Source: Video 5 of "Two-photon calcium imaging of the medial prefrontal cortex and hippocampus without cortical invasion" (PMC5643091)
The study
The authors test two-photon calcium imaging of deep brain areas in living mice, using an 1100 nm laser beam that is narrower than the back aperture of the objective, together with red calcium indicators.

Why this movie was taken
It is the functional recording from the hippocampus during a simple conditioning task. An awake, head-restrained, water-deprived young mouse receives a drop of water every 20 s and may lick at any time. AAV carrying the red calcium indicator jRGECO1a (human synapsin promoter; brighter when calcium rises) was injected into the hippocampus at postnatal day 12-14. The image is a single plane, shown in grey, aimed at the CA1 pyramidal layer 1000 µm below the cortical surface, with the overlying cortex left in place. Field 509 x 159 µm (about 1 µm per pixel). Recorded at 30 Hz after averaging, downsampled to 5 Hz and smoothed in space and time; the printed clock runs from 0.0 to 79.8 s. White circles at the bottom right mark water delivery.

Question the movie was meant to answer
Can signals from individual cells be followed at this depth, and how, if at all, does their brightness change over time and relative to water delivery?

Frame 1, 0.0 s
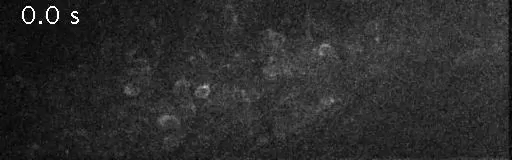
CA1 pyramidal neurons of an awake young mouse are filmed here, still beneath their intact cortex. Their somata form a packed sheet that receives input from CA3 and entorhinal cortex and sends hippocampal output onward. In other recordings these cells fire sparsely, often in short bursts; some fire with place, time or reward, and groups fire together in sharp-wave ripples during quiet rest. Each burst opens voltage-gated calcium channels, and the calcium that enters binds jRGECO1a, which brightens within tens to hundreds of milliseconds and fades more slowly as calcium is pumped out. The signal therefore follows spiking indirectly. Water every 20 s asks whether cells respond to the drop, to licking or to its expected time, or fire independently of it.

At the start, roughly ten neurons stand out faintly from a dim background, with no water mark showing. The clearest is a ring about 15 µm across, and a neighbour shows only an arc: cytoplasm holding indicator around a darker nucleus, as expected for healthy, nucleus-excluded expression. The synapsin promoter also allows interneurons, so cell type is not certain. Most of the layer is probably at low resting calcium or poorly labelled; one frame cannot separate a brighter cell's activity from its higher expression.

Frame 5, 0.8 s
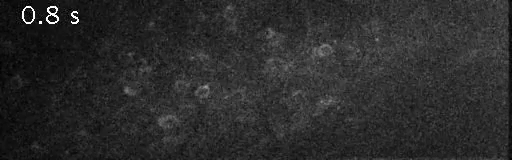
One CA1 neuron probably clears calcium during this first 0.8 s, between deliveries, while the others stay quiet. The brightest ring-shaped cell loses about a third of its brightness, mostly by 0.6 s, and keeps its position and ring shape. Three other clear somata, including the large arc and the crisp ring across the layer, hold nearly steady. That is what calcium leaving jRGECO1a after spikes fired before the recording would produce, although a depth change affecting only this cell is not excluded. No neuron shows a clear new calcium rise, and no water mark appears.

The outlines of other cells change more than their brightness. Two somata that showed mainly a bright upper arc now show fuller rings around a dark nucleus, and a very faint ring becomes visible far to one side from about 0.4 s. A calcium rise should brighten a soma's cytoplasm without completing its outline, so the imaging plane probably cuts these cells at a slightly different depth, as small brain movements would cause in an awake animal. The arcs at the start were therefore probably partial sections of ordinary nucleus-excluded cells.

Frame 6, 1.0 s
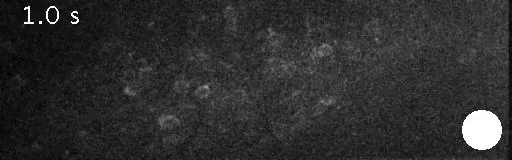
The mouse now receives its first water drop of the recording, with the mark appearing between 0.8 and 1.0 s, but the CA1 neurons do not yet visibly respond. The same somata remain at about their earlier brightness. A few rings look less crisp or slightly brighter or dimmer, no more than the flicker between earlier frames.

This silence says little about whether the cells encode the drop. News of the water, whether through sound, touch, taste or the act of licking, must reach CA1 through several synapses, and jRGECO1a then needs time to bind calcium and brighten. A response would probably emerge over the next few frames, or later if it follows licking, which the movie does not show. The preceding second serves as a brief baseline: no visible cell clearly ramped up in anticipation, although weak or sparse spiking could go undetected. With drops every 20 s, the next should come near 21 s, so a real water response can be tested by repetition.

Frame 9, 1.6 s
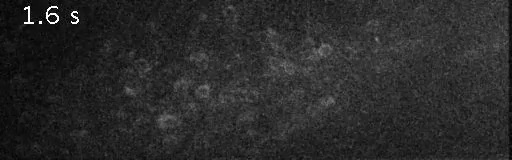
About 0.4-0.6 s after the water mark appeared, a few previously faint CA1 neurons may be starting to take up calcium, but the layer as a whole has not fired together. One soma shows only as a haze at 1.0 s, begins to emerge at 1.4 s and is a clear ring by 1.6 s. Another, in a hazy cluster, brightens over the same frames, and a few very faint somata appear between the brighter ones. The brightest cells hold roughly their earlier level.

This delay would suit spiking followed by jRGECO1a's rise. However, one established cell also changes from a slanted, partial outline to a rounder ring, and the largest ring loses its crisp edge. That points to a small depth shift, perhaps from licking, which could bring faint cells into the plane without any spikes. A calcium response should keep growing in the same cells, then decay. The water mark disappears by 1.6 s.

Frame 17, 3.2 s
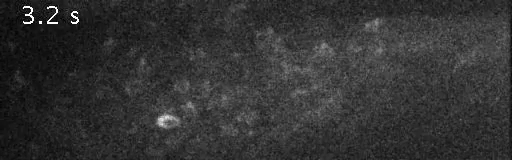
One CA1 neuron may now fire a burst and take up calcium, but it brightens while the brain itself moves. This large soma stays a faint arc until about 2.6 s, then brightens about two and a half times by 3.2 s into a full ring around a dark nucleus, outshining every other cell. Calcium entering with a few closely spaced spikes would load cytoplasmic jRGECO1a at about this speed. A small neighbour brightens with it, by about half.

From 3.0 s a dark margin enters the field, where registration compensated a sideways jump of about 17 µm, and several previously clear rings and arcs fade or blur while other somata appear. Licking and other movements can also shift the brain in depth by several micrometres (PMC7318612), which could bring both cells into better focus. A decay that outlasts the displacement would be the better proof of calcium. The candidates at 1.6 s did not keep growing, which favours movement for them.

The rise starts about 1.8 s after the water mark, late for a direct sensory response but compatible with licking, or with firing unrelated to the drop.

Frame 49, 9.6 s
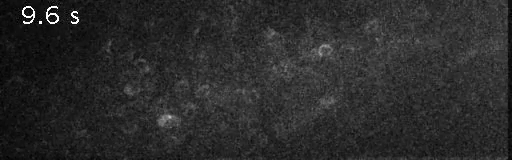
The large CA1 neuron shows the decay of a probable calcium transient, then brightens twice more with no new drop. From a peak near 3.4 s its signal falls halfway back in about 0.4 s. The tissue has returned to place by 4.0 s, yet the soma is still well above its starting level and fades over about another second. In visual cortex jRGECO1a halves in about 0.4 s after activity stops (PMC4846379), so this tail fits calcium leaving the indicator and supports at least some spiking.

The next pulse, at 6.0-6.6 s, is less secure. It rises and falls with another sideways jump, of about 12 µm, and the small neighbour pulses too, so a brief change of focus could brighten both. The large cell then rises again between 7.0 and 8.0 s with no such jump and without the neighbour, and it stays above its 5.4 s low through 9.6 s, as repeated spiking would produce.

Elsewhere, a hazy soma becomes a crisp ring by 9.6 s as another fades, more like refocusing than firing.

These later rises begin 5-6 s after the water, so at least some of this cell's activity is probably not a direct response to the drop. Licking cannot be excluded.

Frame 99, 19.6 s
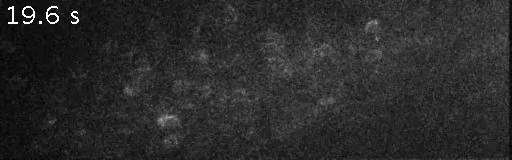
Different CA1 neurons take up calcium at different times during this long gap between drops, but several also brighten close together near 17 s. A soma on the far side of the cluster from the large cell brightens over 11.4-12.0 s and fades over about 2 s. A sideways jump of the tissue overlaps the start, but the decline outlasts it, so spiking probably contributes.

Between about 16.4 and 18.0 s that far soma rises again, a soma beside it flashes, a small soma on the large cell's other side doubles, and the large cell follows with a rise of about half. No sideways jump accompanies this, and other rings in the layer do not join. A brief drive shared by a few cells would fit, for example a volley from CA3, but a small depth shift that favours these somata is not excluded.

The large cell does not stay bright throughout: it fades from 12.2 s almost to its starting level by 16.6-17.0 s, so it had probably cleared most of its calcium before firing again.

By 19.6 s these signals have eased. With no water mark visible and the next drop expected near 21 s, they need no fresh drop and do not build toward it; licking remains unknown.

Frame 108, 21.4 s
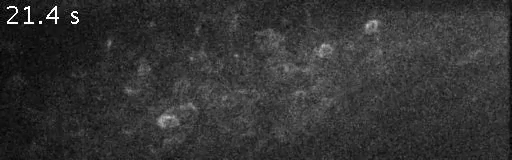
Two CA1 neurons on the far side of the cluster may be taking up calcium, but they do so one after the other rather than as a synchronous layer response. The farther soma goes first: its arc brightens and fills into a compact ring between about 20.0 and 20.8 s, then stays bright. Its neighbour remains a patchy haze until 20.8 s and is a clear ring around a dark nucleus by 21.2 s. A short burst could produce either rise.

Movement is a strong rival, especially for the second cell. As it appears, the small neighbour of the large cell fades, an arc emerges on the large cell's other side, and small bright profiles come and go elsewhere, as if the plane were cutting a new depth. The large cell stays active-looking but gains a fuller outline.

No water mark is visible here, although one was expected near 21 s. The first cell's rise started before that expected time, so anticipation is possible, but one occurrence cannot show it.

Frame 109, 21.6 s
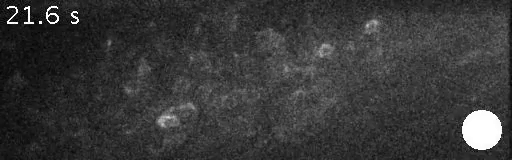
The mouse receives its second drop, with the mark appearing between 21.4 and 21.6 s, and the CA1 neurons do not visibly respond within this 0.2 s. The large cell and the two somata on the far side of the cluster keep about the same brightness and outline. The arc beside the large cell looks slightly clearer, but by no more than the usual flicker. As with the first drop, the wait is too short to rule out a response.

The order of events is more useful. The drop came about 20.6 s after the first, slightly later than the 21 s I had expected. Both far-side somata were already bright rings before it, so this water cannot have caused their rises. Anticipatory firing, licking before the drop, unrelated spiking or a depth shift all remain possible. Because these cells start bright, a water response in them would have to appear as a further rise over the next second or two.

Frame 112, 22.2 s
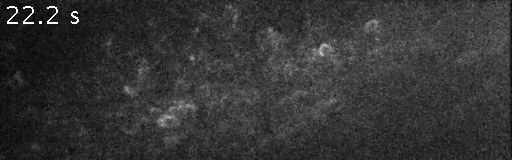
The CA1 neurons still show no shared response 0.6-0.8 s after the second drop, by which time the water mark has gone. If the drop had driven many of these cells to spike promptly, calcium-bound jRGECO1a should already be brightening several somata together. Instead, they change in different directions. The farther of the two far-side somata keeps fading, as calcium clearance after its earlier spiking would produce. The large cell dims by about a quarter and loses its crisp edge, but it does so as a dark margin present since 21.0 s retreats, so the brain sliding back probably explains much of that loss. Neither gives the further rise that a water response would need.

The nearer far-side soma stays bright, intensifying along part of its rim while the rest of its ring weakens. A small soma on the large cell's other side from the arc brightens modestly from 22.0 s. That could be a brief burst, but with outlines changing in several cells at once, the same movement, perhaps from licking, is at least as likely. A response near 2 s, like the large cell's after the first drop, remains untested.

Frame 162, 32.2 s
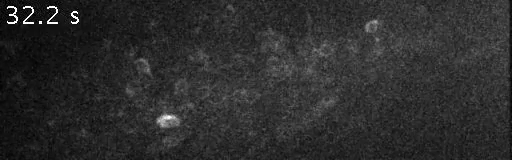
The large CA1 neuron brightens three times after the second drop, and the last rise, near 30 s, is the most convincing calcium transient so far. First it doubles between 22.4 and 23.0 s, about 1 s after the drop, and is back by 23.6 s. A sideways jump of about 17 µm has the same timing and the small neighbour brightens too, so refocusing may explain this pulse; spiking linked to water or licking remains possible. Second, it rises by about a third between 26.0 and 26.8 s, as the nearer far-side soma becomes its brightest crescent.

Third, its cytoplasm doubles between 29.4 and 30.0 s and fades only slowly to 32.2 s. The tissue does not jump, the soma keeps its position and oval outline, and the small neighbour hardly changes, so calcium entry explains this better than refocusing. Sustained brightness would need continued spiking, given the earlier decay within about half a second.

The far-side somata follow other schedules: the farther one peaks near 28 s, while the nearer one has lost its signal by 28.8 s. This favours mostly independent firing over a layer-wide response. Faint rings elsewhere come and go, including one with a tapering end, perhaps a dendrite base, at 32.2 s; depth shifts could explain these. Licking remains unknown.

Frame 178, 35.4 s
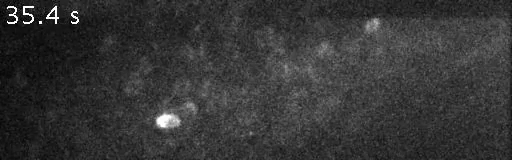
A far-side CA1 neuron probably takes up calcium first, and then the brain moves and the large cell flares, nearly 14 s after the last drop. From 32.2 to 34.2 s the large soma dims by about a fifth, as sparse spiking with partial calcium clearance would give. Meanwhile the farther of the two far-side somata brightens by more than half between 33.2 and 35.0 s, starting well before any jump, as a short run of spikes would produce. From 35.0 s the tissue slides by about 18 µm: a dark margin drops into the field, rings across the layer blur to haze, and the large cell nearly doubles within 0.6 s as the small soma beside it brightens.

The same two cells brightened together during shorter jumps at 3.2, 6.2 and 23.0 s, whereas the small one did not join the large cell's jump-free rise near 30 s. Better focus on both is therefore a strong rival to calcium entry. Firing linked to the movement could add to it, as CA1 activity changes with behaviour in other recordings. The large cell's dark nucleus largely disappears partly because some of the soma reaches the top of the display range. A decay that outlasts the tissue's return would support spiking.

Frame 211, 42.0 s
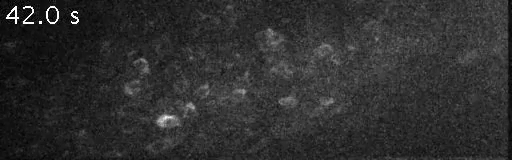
The brain stays displaced for more than 4 s and the large CA1 neuron stays very bright for just that long, so much of this plateau is probably a changed cut through the cell. Its soma stays bright through 38.8 s, near the top of the display range at first, then halves between 39.2 and 39.8 s as the dark margin leaves the field. From 39.4 s the fall is almost complete within about 0.4 s, faster than calcium leaving jRGECO1a should allow, since the indicator only halves in about that time (PMC4846379). When the margin briefly returns at 40.8-41.2 s the cell doubles again, then drops with it. By 42.0 s its brightness is back where it was before the movement. Spiking during the plateau is possible, but this is not the decay that would prove it.

As the tissue settles, the small neighbour is brightest near 39.6 and 41.0 s, the two somata of a nearby pair become clear in turn, at about 40 and 41 s, and two compact somata are distinct by 42.0 s. Separate bursts could do this, but outlines change throughout, so new depths are at least as likely.

No water mark is visible here. With the third drop due near 42 s, these last changes could be anticipatory, but refocusing is more likely.

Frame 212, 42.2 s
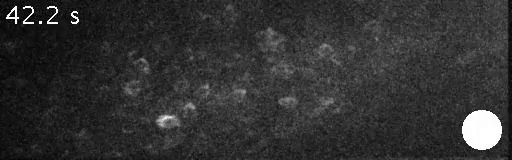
The mouse receives its third drop, with the mark appearing between 42.0 and 42.2 s, and the CA1 neurons again show no visible response within 0.2 s. As before, this is too early to judge a response. The large cell keeps its position, bright cytoplasmic rim and dark nucleus, and its signal is level, as it has been since about 41.6 s. Of the two compact somata that emerged just before the drop, one holds steady and the other becomes more diffuse, so neither shows the continued growth expected of an anticipatory burst.

The drops have now come about 20.6 s apart twice, regular enough that a trained mouse could in principle time them. Yet the cells did not brighten together before either of the last two. The tissue is back in place and the large cell enters this trial on a flat baseline well below its 38.8 s level, so a new rise over the next 2 s should be easier to detect.

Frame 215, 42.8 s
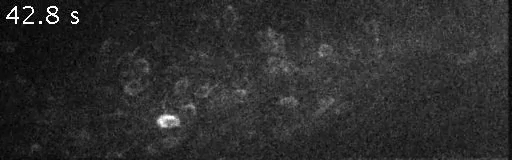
The large CA1 neuron probably fires again 0.4-0.8 s after the third drop, while the layer around it shows no shared response. Its soma rises little through 42.4 s, then clearly, reaching about one and a half times its pre-drop level by 42.8 s, when the water mark has gone. Its position and oval outline hold, the brightness is mainly in the cytoplasm and the tissue makes no sideways jump, so renewed calcium entry fits well. This is the cleanest rise yet to follow a drop.

The other somata change in different directions. The small neighbour weakens from a bright arc to a fainter, wider ring, unlike its brightening in every earlier jump; the steadier of the two compact somata thins to an arc, and a ring beyond the cluster fills out. Such mixed changes of outline suggest a small depth shift, which may add to the large cell's gain.

The delay suits spiking driven by the drop or by licking. On the first trial this cell rose only after about 1.8 s, and on the second it dimmed at this delay before a pulse about 1 s after the drop, both during jumps of the tissue. It also fires between drops, so coincidence remains plausible.

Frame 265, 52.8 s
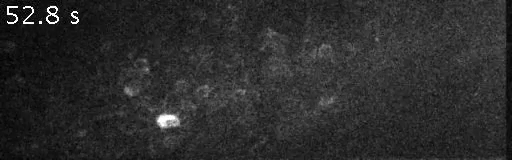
The large CA1 neuron probably fires a long series of bursts, with its strongest signal so far peaking more than 5 s after the third drop. Its post-drop signal keeps rising to 44.6 s and eases by 46.4 s. It then climbs again from about 4.2 s after the drop, before the tissue jumps, and by 47.8 s the whole soma is bright enough to hide its dark nucleus, more than half of it at the top of the display range. A thin process joined to the soma stands out at the same time. This is probably a dendrite, where spikes travelling back from the soma can also admit calcium. The soma falls back to a ring by 49.4 s and dims further to 51.2 s, then brightens by about a third by 52.4 s with no jump and without the small neighbour, so fresh spiking is likely.

The small neighbour brightens at 47.8 s, but a sideways jump begins at 47.6 s and several other rings blur, so the neighbour's change and the very top of the surge are probably helped by movement. Elsewhere, a soma in the nearby pair forms a bright crescent by 51.2 s, perhaps separate activity or refocusing. The largest surge thus lacks a fresh drop, weakening a water-locked account; licking remains possible.

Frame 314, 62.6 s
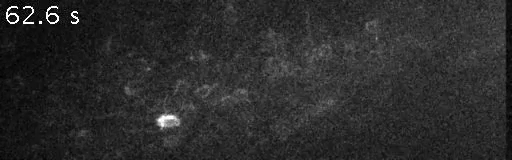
The large CA1 neuron probably slows its firing with two fresh bursts, the second just before the fourth drop comes due near 62.8 s. Its soma stays bright at 54.4 s and dims steadily to 58.8 s, rises by about a quarter by 59.6 s, fades again to 61.6 s, then brightens by half within about 0.8 s, peaking at 62.4 s. Position and oval outline hold and the tissue does not jump, so calcium entry fits both rises. Even its low points far outshine its neighbours, so sparse spiking probably keeps calcium raised, though a lasting focus change or high resting calcium could contribute. The late rise precedes any visible water mark, but resembles this cell's earlier mid-interval rises, so it is weak evidence for anticipation.

Other somata do not join it: the small neighbour brightens near 56.0 s, a far ring sharpens at 56.0-57.6 s then fades, one soma is clear from 59.0 s, and the soma touching it flashes at 61.4-61.8 s. These could be separate bursts or refocusing. At 62.4-62.6 s a thin curved process appears, rooted in the large soma at the place seen near 47.8 s. It is probably the same dendrite, and it shows as the soma peaks, as calcium reaching the dendrite would produce, though a small depth shift could also reveal it.

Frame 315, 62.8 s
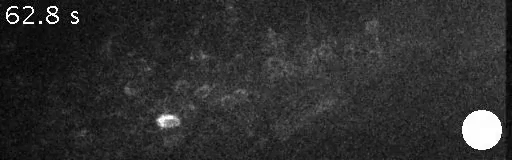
The mouse receives its fourth drop, with the mark appearing between 62.6 and 62.8 s, and the CA1 neurons show no visible response within this 0.2 s. The large cell keeps its position and oval outline and eases slightly, as it has since its 62.4 s peak, so its rise just before the drop does not continue as an anticipatory ramp would. The small dimming is near flicker and could be calcium clearance or a focus change. The surrounding rings stay faint, with no shared brightening.

The thin process has largely faded, while the rounded outline of another soma is clearer near its far end. The far part may therefore have been mixed with that soma's edge, but the near part sprang from the large soma itself, so a dendrite remains the likelier reading, now dimmer or slightly out of plane.

The drops have now come 20.6 s apart three times. At that spacing the next would fall after the movie ends, so this is probably the last trial. The large cell has risen after each earlier drop, but at different delays and twice while the tissue jumped; a water-locked response should appear again over the next 2 s.

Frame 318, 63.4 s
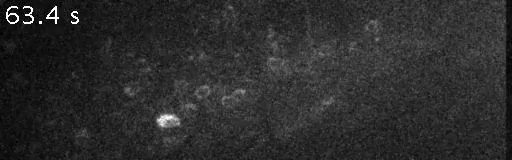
The CA1 neurons again show no clear shared calcium response 0.6-0.8 s after the fourth drop, when the water mark has gone. The large cell stays at the same position but dims by about a tenth, continuing to fade from its peak just before the drop, as calcium clearance would produce. It does not repeat the clear brightening seen at this delay after the third drop, so that rise was not a response with a fixed short delay.

Several other somata gain outline rather than strong brightness: one near the large cell closes into a thin ring by 63.0 s, the small neighbour becomes an arc by 63.4 s, and a distant soma turns from haze to ring. Weak spiking in a few cells is possible, but completed outlines around dark nuclei favour a small depth shift, perhaps from licking. A later response, near 2 s, remains untested.

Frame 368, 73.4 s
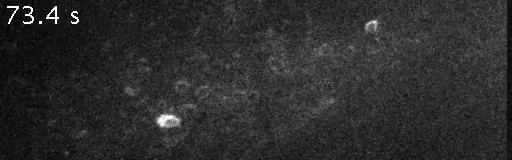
The large CA1 neuron brightens again about 2 s after the fourth drop and once more later, while a small cell and a distant one follow their own schedules. A small bright profile on the opposite side of the large cell from the cluster flashes first, at 64.4-64.8 s, and fades over about 3 s, as a burst and clearance would. The large cell starts to rise at 64.6 s and peaks near 65.2 s, dims by 66.4 s, then rises by half by 68.2 s and stays high at 70.0 s before easing. A sideways jump at 65.0-65.8 s brightens the small neighbour and blurs a ring, so it probably adds to the first peak. The second rise has no jump, which favours calcium.

The distant soma, the farther far-side one seen earlier, shows a weak rise near 66 s that is gone by 67.2 s. It then climbs from about 69.4 s to 71.2 s, dips, and peaks at 73.4 s, as repeated bursts would produce. A ring nearer the cluster sharpens by 70.0 s and fades again by 73.4 s, so one shared focus change does not explain both.

The large cell has now risen within about 2.4 s of every drop. Onsets vary from about 0.4 to 1.8 s and the tissue jumped in three trials, so a water or lick response is possible but not established.

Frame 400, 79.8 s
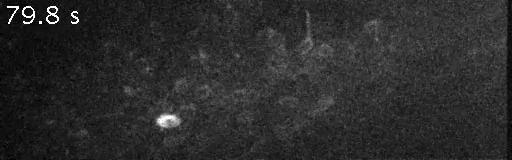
The large CA1 neuron brightens once more during a movement, clears calcium, then fires again as the movie ends, more than 10 s after the last drop and with no new one visible. Its peak at 74.0-74.4 s coincides with a sideways jump, and the small neighbour brightens and fades with it, so movement probably adds to it. The soma is sharply dimmer by 75.0 s, sinks further to 77.8 s, then almost doubles between 77.8 and 78.6 s at the same position. No jump accompanies this last rise and the neighbour does not join, so a burst is likely. The distant soma falls from its peak to a faint ring by about 76.6 s and stays dim, as calcium clearance after its run of spikes would produce, although its outline also changes.

In the last half second another neuron shows a tapered soma with a long thin process, probably a dendrite, both brightening together to 79.8 s. Faint traces of it at 75.6-76.6 s mean a depth shift could reveal it, but a burst just beginning is also possible.

Overall, individual cells can be followed at this depth, the large one most securely. Their activity is mostly staggered. The large cell rose after all four drops, but at varying delays and mostly while the tissue moved, and it also rose without water; licking remains unmeasured.

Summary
CA1 neurons probably fire in bursts at separate times. Each burst admits calcium, which brightens jRGECO1a quickly and fades more slowly, so the movie reports spiking indirectly. At 0.0 s about ten somata were faintly visible, several as cytoplasmic rings around dark nuclei. The mouse received water at about 1.0, 21.6, 42.2 and 62.8 s, and the layer never brightened together afterwards.

One large neuron dominated. It brightened by half or more within about 2 s, while the tissue held still, near 30, 43, 62, 68 and 78 s; these are the most secure calcium transients. Other peaks, at 3.2, 6.2, 23.0, 35-39, 41.0, 65 and 74 s, came with sideways brain jumps of about 10-20 µm, and several rose and fell exactly with the jump. The 47.8 s surge began before a jump. Other somata followed different schedules: a far-side cell peaked near 12, 21, 28, 35 and 73 s, and four cells brightened within about 1.5 s near 17 s.

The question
The movie answers partly. Individual somata can clearly be resolved and re-identified at this depth: the large cell keeps its place from 0.0 to 79.8 s, and its dark nucleus reappears after surges. Its brightness changes over fractions of a second to seconds, probably with calcium when the tissue is still. During jumps, focus may change it as much; its halving at 39.2-39.8 s was too fast for indicator decay alone. Fainter cells are followed less securely.

A relation to water is possible but not shown. The large cell rose within 2.4 s of all four drops, with onsets about 1.8, 0.8, 0.4 and 1.8 s after them. Shifting the drop times rarely gave as large an average rise in that window, but shorter windows were unremarkable. Only the third rise was free of a jump, and the largest surge, at 47.8 s, came more than 5 s after a drop. Other cells showed no consistent response. Four trials without lick data cannot separate water, licking, movement and coincidence.

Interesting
1. The large neuron becomes lastingly brighter, from a faint arc at 0.0 s to a dominant soma by 32.2 s and at 79.8 s. Sustained firing, slow calcium clearance or focus drift could explain this. Its broad oval soma, about 22 by 11 µm, and several thin processes radiating in the plane would suit an interneuron, or a pyramidal cell's basal dendrites. Its peaks reach the display limit, so their sizes are underestimated. A calcium-insensitive marker and interneuron labelling would test these.

2. A small neighbour brightens with it during brain jumps (3.2, 23.0, 35.4, 65 and 74 s) but hardly at all in the large cell's jump-free rises (30, 43, 52, 62, 68 and 78 s). Movement therefore explains the pairing better than shared input or spread of light; firing tied to the movement remains possible. Depth tracking and lick or locomotion records would help.

3. By 79.8 s one soma tapers into a thin process running within the image plane, both brightening in the last half second. It is probably a dendrite, perhaps of a tilted pyramidal cell or an interneuron; whether it is active is uncertain. A z-stack, followed by post hoc reconstruction, would show the cell's type and orientation.

